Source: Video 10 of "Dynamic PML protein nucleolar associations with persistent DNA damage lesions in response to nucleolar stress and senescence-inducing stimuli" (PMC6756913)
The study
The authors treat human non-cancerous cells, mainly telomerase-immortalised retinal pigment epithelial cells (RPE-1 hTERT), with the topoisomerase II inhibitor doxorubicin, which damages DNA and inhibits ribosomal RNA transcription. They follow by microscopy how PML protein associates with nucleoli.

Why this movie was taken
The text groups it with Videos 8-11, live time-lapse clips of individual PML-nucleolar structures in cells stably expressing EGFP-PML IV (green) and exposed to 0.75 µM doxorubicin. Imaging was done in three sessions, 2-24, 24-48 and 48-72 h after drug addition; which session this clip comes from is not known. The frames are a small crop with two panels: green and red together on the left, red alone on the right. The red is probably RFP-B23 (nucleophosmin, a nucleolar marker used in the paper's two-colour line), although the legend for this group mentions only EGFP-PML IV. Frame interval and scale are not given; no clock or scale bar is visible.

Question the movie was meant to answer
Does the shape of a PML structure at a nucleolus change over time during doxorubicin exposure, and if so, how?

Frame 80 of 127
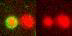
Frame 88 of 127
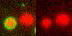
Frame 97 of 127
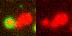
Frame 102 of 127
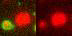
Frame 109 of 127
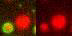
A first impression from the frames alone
A PML-wrapped compartment appears to release B23-rich material, which fuses with the nucleolus while the PML stays behind. Seen: the shell is closed around a strong core at 94. According to the frame-by-frame notes, B23 bulges past the rim at 95 and forms a curved strand to the nucleolus at 96. At 97 a broad B23 extension lies between the two bodies. It is absorbed by 101-102, while the shell's core becomes dim and the PML body smaller. Known: nucleolar bodies behave as liquid-like phases that fuse and round up. Inference: a PML shell around nucleolus-derived material can give contents back, so wrapping is not necessarily terminal segregation. The background describes only PML-nucleolus association and does not explain this return. It is a single blurred event, and a lobe entering from another depth is not excluded.

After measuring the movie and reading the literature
A PML shell partly empties, then partly refills
In one cell recovering from a DNA-damaging drug, a small PML-coated droplet of nucleolar protein, which the authors show as an unchanged, persistent one, appears once to push about half of its contents into the neighbouring nucleolus within half an hour, survive as a smaller shell, and then partly brighten again.

Not tested, because the data are not supplied: depth (no z-stacks) and origin of the protein (no photo-labelling). The claim rests on one event in one PML shell, absent from the two other two-colour movies opened.

When cells recover from doxorubicin, a piece of nucleolus can be pinched off inside a PML shell, the PML nucleolus-derived structure. The authors describe four fates: persistence, fusion with the nucleolus, loss of the PML coat, or fusion with another PML structure. This clip is their published example of persistence, Fig 5C, which starts 3.3 h after drug removal and lasts 10.5 h. A frame is therefore about 5 min, and the background's drug-exposure setting is wrong.

The pixels show more than persistence. The B23 core brightens from 86 to 177 units. At frame 95 it bulges through one side of the ring, still separated from the nucleolus by a dark valley. At 96 a bridge forms, at 97-98 it becomes a nucleolar lobe, and by 101-102 the nucleolus is round again. In 30 min the core falls to 99, the steepest fall in the movie. The shell loses about 5,200 units of red, while the rest gains 7,000 and settles at +3,400, a rough balance because the nucleolus is clipped. PML drops 16%, turns pear-shaped, then regains its ring. Red per green in the shell goes 0.552, 0.326, 0.465, so about 60% of that drop is regained.

Some results speak against the reading. Total red overshoots by 9% during the event. Red and green rise together afterwards, so returning focus may explain part of the refill, and the last two frames dip. Red background rises during early filling, and a core in another clip also brightens.

Release from shell to nucleolus is still the best reading, at about 75%. The paper's Fig 5D shows the same sequence run to completion, reported for 6% and 21% of structures, so release itself is known. That wrapping is not terminal is therefore already in the paper. We did not find partial fusion with survival and partial refilling in its text; Fig 5C is labelled 'no change' and a matching bar in Supplementary Fig 7B is marked persistent. Reversible storage in PML bodies is known for misfolded proteins.

The result is a partial, survivable version of a known fate, seen once. Plotting core B23 over time in the authors' other persistent structures would show whether it is common.

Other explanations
1. A nucleolar lobe or third B23 body came into view while the shell moved partly out of focus: about 15%. For: no z data; 9% overshoot; green also falls 16%. Against: the bulge begins at the shell and is separate from the nucleolus at 95; red per green falls 0.552 to 0.326; edges stay sharp.
2. B23 equilibrated through a neck without bulk expulsion: about 8%, hard to separate. Against: a discrete bulge and lobe, and PML shape change.
3. Display, compression or bleed-through: about 2%. Both panels and the sharper Fig 5C agree.
4. Terminal fusion or stripping: excluded for this clip; ring and core are present at 115-127.
For the later brightening alone, return to focus is a serious rival: green rises with red. It is not the whole story, because red per green also rises, 0.326 to 0.465.

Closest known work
Nearest: PMC6756913 (source, opened). Same: this very clip is printed, and B23 of a PML-NDS joining the nucleolus with PML contraction is reported (Fig 5D, 2 of 35 and 6 of 28 by the percentages). New: here the fusion is partial and the shell survives with its core partly restored, inside an example labelled 'no change'.
PMC11466457 (eLife 2024, opened at keyword passages): PML-NDS hold nucleolar material, rDNA and break markers; no release in the passages read.
PMC6669919 (EMBO J 2019, opened at keyword passages): PML bodies store misfolded proteins and release them during recovery; different cargo, no bridge to the nucleolus in the passages read.
PMC10652021, PMC13743745, PMC9194678: search openings only.

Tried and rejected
Drug-exposure setting: wrong, the clip is after washout. Defocus as sole cause, duplicates, single-panel artefact: no support. Strict mass balance: not possible with clipping. Repetition: absent in 2 testable movies; the core measurement applied to the Fig 5E movie gave a largest 6-frame fall of 30 against 80 here. Core B23 also rises there (123 to about 180), so slow filling is not special to this shell, and focus or expression may contribute. My earlier wording that the event suggests hidden partial fusions across the whole persistent class was dropped: only one was counted. The dip at frames 55-60, when the nucleolus leaves the crop, was not interpreted. Eight literature searches found no report of partial PML-NDS discharge.

